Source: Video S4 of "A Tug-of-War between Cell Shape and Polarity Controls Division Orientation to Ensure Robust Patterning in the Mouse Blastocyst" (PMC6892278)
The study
The authors film mouse pre-implantation embryos and isolated embryonic cells (blastomeres), measure cell shape and division, and change cell shape experimentally to ask how shape and the apical domain (a polarised region of the cell surface) relate to division orientation.

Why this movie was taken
It tests the effect of an imposed shape change on single cells. Blastomeres were isolated from 8-cell embryos and placed in a microfluidic confinement device. Left panel, "Compressed": 16 µm pillars; compressed cells averaged 17 µm high and 46 µm across. Right panel, "Not compressed": control, 30 µm pillars. Green is Ezrin-GFP (from injected mRNA), which marks the apical domain and also accumulates at the cleavage furrow during cytokinesis; red is mT, a plasma membrane marker. Spinning-disk microscopy, images every 10 min. The movie opens with a label card; the last frame is stamped 60, presumably minutes (unit not printed). Scale bars 10 µm.

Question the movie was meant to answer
Does flattening an isolated blastomere affect the orientation of its division and how the Ezrin-GFP signal is distributed between the two daughter cells?

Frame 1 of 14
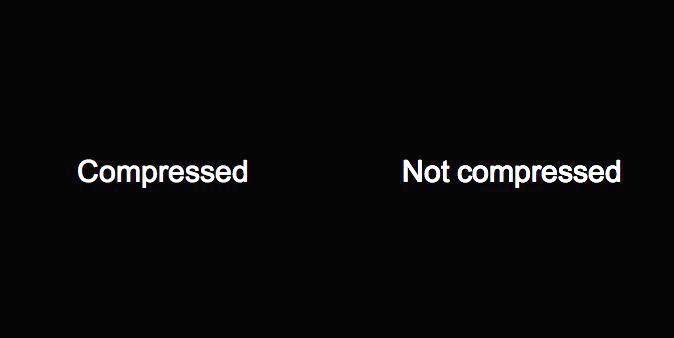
Each cell in this experiment is a blastomere taken from an 8-cell mouse embryo, the stage at which blastomeres normally polarise. In the intact embryo, the contact-free surface of each cell builds an apical domain rich in Ezrin, a protein that links actin to the plasma membrane, while cell contacts exclude it. When the cell divides, spindle orientation decides who inherits that domain: a spindle lying parallel to it shares it between both daughters, whereas one pointing toward it gives it mostly to one. From other work, daughters keeping the domain tend toward trophectoderm, and those lacking it tend to be internalised and become inner cell mass.

Two cues could steer the spindle: the apical domain itself and cell shape, since many animal cells align their spindle with their long axis. Isolation removes neighbours, and confinement under 16 µm pillars imposes a flat shape that should favour a spindle lying in the plane of flattening; 30 µm pillars leave the control freer. Ezrin-GFP will report the domain and later the furrow, and mT the cell outline.

This opening frame only names the two conditions, so no cell is visible yet, and polarity, cell-cycle stage and shape remain unknown.

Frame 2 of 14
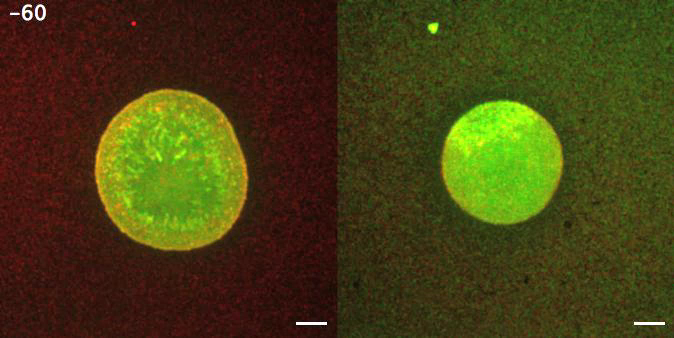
Both blastomeres are still single cells, and each already carries an uneven Ezrin-GFP pattern an hour before time zero, presumably set near division. The control is round in outline, about 39 µm across, as expected when cortical tension rounds an isolated cell; its height is not visible, and 30 µm pillars would flatten it slightly. Its Ezrin is enriched in a broad cap on one side, probably the apical domain, suggesting that polarity persists or has re-formed without neighbours.

The confined cell spreads to roughly 50 µm across. A disc of that width and about 17 µm high, with rounded edges, holds a volume similar to the control's, so flattening has probably redistributed the cell's volume rather than enlarged the cell. Its Ezrin lies in short, bright streaks around a duller centre, while mT outlines an intact margin. This may be a ring-like apical domain seen face-on against a confining surface, with streaks from microvilli or membrane folds; Ezrin around internal organelles is an alternative. Neither cell has a furrow, so spindle orientation remains unknown.

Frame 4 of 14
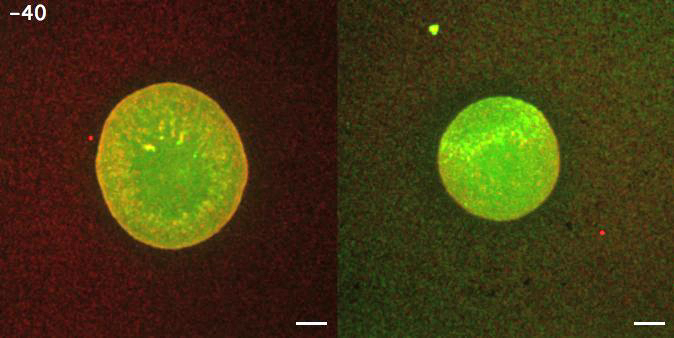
Ezrin is being redistributed in both blastomeres before any sign of cytokinesis. In the control, the fairly even Ezrin cap gradually resolves into a bright curved band along its inner border, with a dimmer area beyond it. Ezrin may be shifting to the rim of the apical domain, or the cell may have rolled to show more of that rim; one view cannot separate these. Either way, one side of the cell stays polarised.

In the confined blastomere, most of the short Ezrin streaks seen at −60 persist at −50, then fade by −40, leaving a few bright clumps on one side of the duller centre. Its cortex also smooths, losing a slightly flattened side. This would fit microvilli or membrane folds being taken apart as the cell approaches mitosis, when other work reports weakening of the apical domain; drift in focus could contribute. Without a chromosome or spindle marker, mitotic entry is a guess, and neither cell has a furrow.

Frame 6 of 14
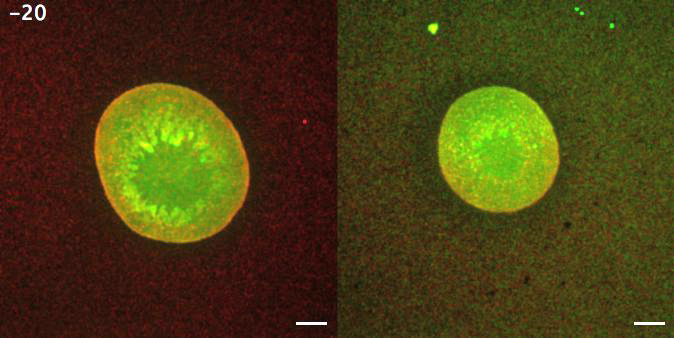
The confined blastomere re-concentrates Ezrin into a ring between −30 and −20, while its outline becomes modestly oval. After little change from −40 to −30, short radial Ezrin streaks brighten around nearly the whole duller centre. This rapid return argues against my earlier idea that their fading was a one-way loss of microvilli before mitosis; a change in cortical folding or in focus is at least as likely.

The control's curved Ezrin band weakens but persists at −30, lying nearer the middle of the visible face than at −40, and by −20 it has become part of a grainier, smaller ring, still brighter on the original side. The centre of Ezrin enrichment shifts from about 6 to about 4 µm off the cell's middle, so the cell may be rolling its domain toward the viewer or moving Ezrin within its cortex. Since a 39 µm cell is probably also lightly squeezed by 30 µm pillars, both rings may instead mark the edge of contact with the chamber, wider in the flatter cell, rather than a true apical rim.

The new oval shape could reflect an aligning spindle or uneven cortical tension. The control is slightly oval too, and neither cell has a furrow, so division orientation remains open.

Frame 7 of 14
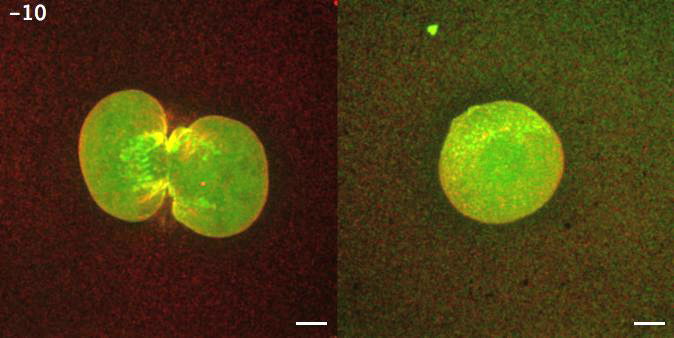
The confined blastomere enters cytokinesis within this single 10 min interval: it now has two similarly sized lobes side by side, joined by a neck roughly 15 µm wide. Since the furrow normally forms across the spindle midzone, the spindle probably lay in the plane of flattening. The division axis is only loosely related to the slight oval at −20, about 40° away from it, so flatness may have mattered more than that shape.

Ezrin and mT are intense at the furrow, where actomyosin probably gathers and folds membrane. That Ezrin is cytokinetic, but fainter streaks curve away from the furrow into both lobes, as if it is cutting through the earlier ring. Both daughters would then inherit part of it. The arcs do not encircle each lobe, which weakens my earlier contact-edge explanation and favours a persistent apical domain.

The control remains round and undivided, but its Ezrin ring gives way to a broad arc back on the original side, with the enrichment again about 7 µm off the cell's middle. A one-sided pattern that turns into a ring and back fits a domain that persists while the cell rolls, or one that shifts reversibly in the cortex. A small cortical indentation lies on this Ezrin-rich flank and could be an early furrow or a local irregularity.

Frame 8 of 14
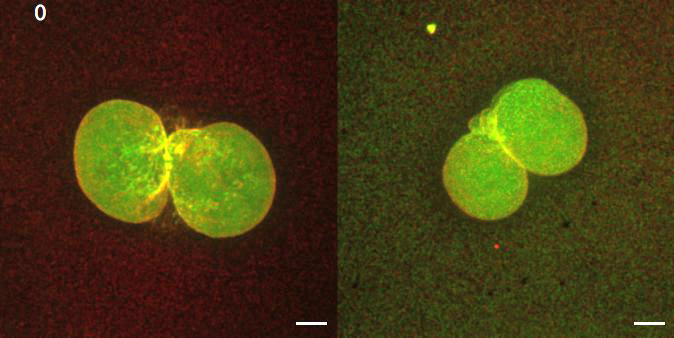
The control blastomere now divides too, going from one round cell to two daughters within 10 min. A tuft of small, blebbed membrane folds sits at one end of the new boundary, close to the indentation at −10, which supports reading that dent as an early furrow. Ezrin and mT concentrate there and along the boundary, as expected where the contractile ring gathers cortex. In this view the division axis lies about 60° from the direction in which Ezrin was richest at −10, so the spindle did not simply point at the domain, unless the cell turned in between. The daughter nearer that side looks larger and brighter, hinting at unequal inheritance, but most of that signal is diffuse, and a tilted division could also make the daughters look different.

The compressed pair closes its furrow: the open neck becomes a bright boundary between two rounder daughters, although abscission cannot be judged. Ezrin's arcs loosen into scattered streaks and patches in both daughters, denser near the boundary in one. Both probably keep some apical material, but leftover furrow Ezrin still confuses the comparison.

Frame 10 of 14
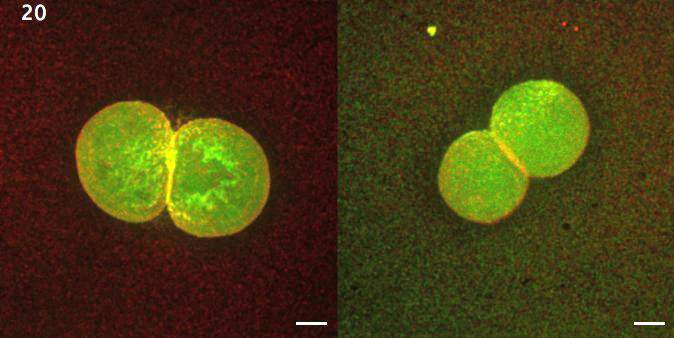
The control pair clears its division machinery while the compressed pair keeps Ezrin at its boundary, and the Ezrin elsewhere now shows inheritance better. In the control, the tuft of folds is gone by 10 min, leaving one rounded bleb on the larger daughter beside the boundary; this too is gone by 20, probably as furrow tension relaxes and membrane is reabsorbed. The boundary becomes richer in mT relative to Ezrin, as expected when the contractile ring disassembles. Speckled Ezrin stands out over the outer surface of the larger daughter from 10 to 20 min, while its sister has little. This strengthens the hint of unequal inheritance, although one view may hide part of the sister's surface.

In the compressed pair, the daughters press together along a contact that lengthens to about 28 µm and stays rich in both Ezrin and mT. Leftover furrow material or overlying apical folds could explain this. Away from it, both daughters keep Ezrin but organise it differently: one has fine speckles near the boundary, while the other assembles coarse streaks into an incomplete ring around a duller centre, covering about twice as much of its surface by 20. This could be apical remnants re-forming a domain, or Ezrin around a re-forming nucleus. A simple contact-edge effect seems less likely, because the similarly confined sister lacks the ring. Sharing therefore looks broader than in the control, though not equal at this moment.

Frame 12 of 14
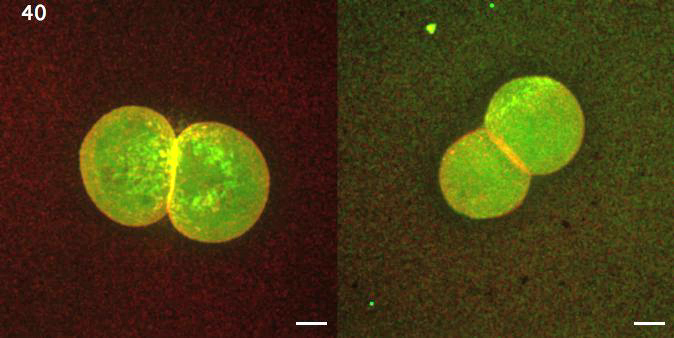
The two pairs now settle into different inheritance patterns. In the compressed pair, both daughters still hold Ezrin 40 min after time zero, mostly on the halves facing each other. One keeps a speckled field; in the other, the streaks weaken at 30 and return at 40 as coarser clumps in an arc that opens toward its sister. Together these look like one maternal apical domain cut in two by the furrow, as an in-plane spindle beneath a face-on domain would produce. The open arc fits a nuclear rim less well, though without a nuclear marker that remains possible.

In the control, the larger daughter keeps its Ezrin speckles on one flank of its free surface, while the smaller stays nearly bare, supporting asymmetric inheritance.

The control boundary is increasingly mT-rich, while its Ezrin falls to about the level of the cell interior, consistent with a cell contact excluding apical Ezrin. The compressed boundary remains bright for both markers, so the two contacts have matured differently over the same 40 min.

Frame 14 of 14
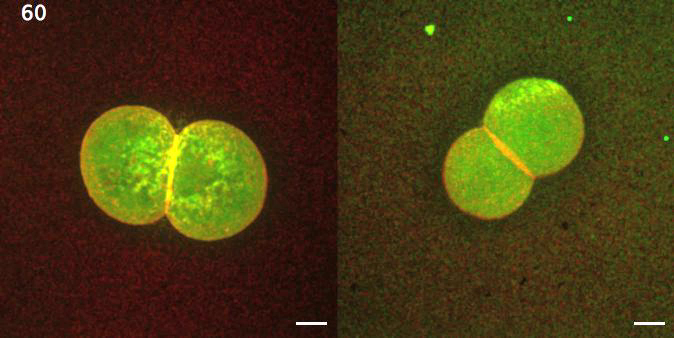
The control's larger daughter is consolidating its inherited polarity. Its Ezrin speckles, spread at 40 from near the contact to the far end, become by 60 a brighter cap with a clearer border, still centred on that flank rather than directly opposite its sister. Cortical flow or fresh Ezrin recruitment could do this, though slight rolling is possible. The smaller sister stays bare. A larger polar cell with a smaller apolar sister matches unequal asymmetric divisions of isolated 8-cell blastomeres, although size alone does not show which divisions are asymmetric [PMC5376319].

In the compressed pair, the daughters' Ezrin becomes more alike: the speckled daughter gains clumps while the other's coarse arc breaks into finer ones, until each carries them over about a tenth of its surface, mostly near the shared boundary. The split-domain reading holds.

Flattening therefore probably held the spindle parallel to a face-on apical domain, so both daughters inherited part of it. The control's spindle may have pointed more toward its domain, as most do in isolated blastomeres [PMC5300053], but that is inferred from the unequal outcome: before the furrow, Ezrin lay well off the eventual division axis. With one cell per condition and no spindle marker, this pair illustrates the effect rather than proving it.

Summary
A polarised 8-cell blastomere passes its Ezrin-rich apical domain to its daughters according to where the furrow falls relative to it, and the spindle sets the furrow's position. From −60 to −20 min, both cells are undivided with uneven Ezrin: in the control a broad cap, then a curved band that moves toward the middle of the visible face and becomes a ring, and in the flattened cell streaks around a duller centre, probably a domain seen face-on. The compressed cell is furrowing at −10, cutting through Ezrin arcs while furrow Ezrin and mT accumulate. The control, with Ezrin back on one side and only a small indentation at −10, is two cells by 0. By 20, one larger control daughter carries most surface Ezrin speckles, which form a clearer cap on its flank by 60. Both compressed daughters keep Ezrin patches near their shared boundary; one has about twice the other's at 20, but they are similar by 60. Ezrin structure therefore probably persists through cytokinesis and is divided by it, rather than being built entirely anew afterwards.

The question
The movie answers partly. Ezrin distribution clearly differs: both compressed daughters retain it (20 and 60), while one control daughter retains most (20 to 60). Orientation is inferred. The compressed furrow at −10 separates two lobes side by side, so the spindle probably lay in the plane of flattening and parallel to a face-on domain. The control also divides largely within view, along an axis about 60° from where its Ezrin was richest at −10, so its asymmetry does not come from a spindle seen pointing at the domain; the domain may extend out of view, or the cell may have turned before dividing. Flattening might also have changed domain position as well as spindle angle. With one cell per condition, no spindle marker and one view, causation needs the wider dataset.

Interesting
1. The Ezrin-rich control daughter is larger, about 31 against 27 µm across. In other isolated 8-cell blastomeres, asymmetric divisions that were unequal always left the polar daughter larger, but many asymmetric divisions were equal [PMC5376319]. Apical cortex might displace the spindle or resist furrow ingression. Confidence is moderate, because tilt could mislead. Test: measure volumes in 3D with spindle and cortical tension readouts, with and without the domain.

2. The compressed sisters' boundary remains rich in Ezrin at 60, whereas the control contact becomes mT-rich and Ezrin-poor. Confinement, or a furrow through the domain, may delay exclusion of apical proteins from the contact. The difference is clear, but its cause is uncertain because apical folds could overlie the boundary. Test: 3D imaging with E-cadherin and a midbody marker, comparing compressed cells with uncompressed symmetric divisions.

3. Compressed Ezrin streaks fade by −40 and return by −20, around a dull centre. This could be cortical remodelling before division, or only focus; the cell margin stays equally sharp through the fade but is softer at −20, so focus explains the return more easily than the loss. Confidence is low. Test: rapid z-stacks with actin, Par6 and chromosome markers, which would also separate an apical ring from perinuclear Ezrin.

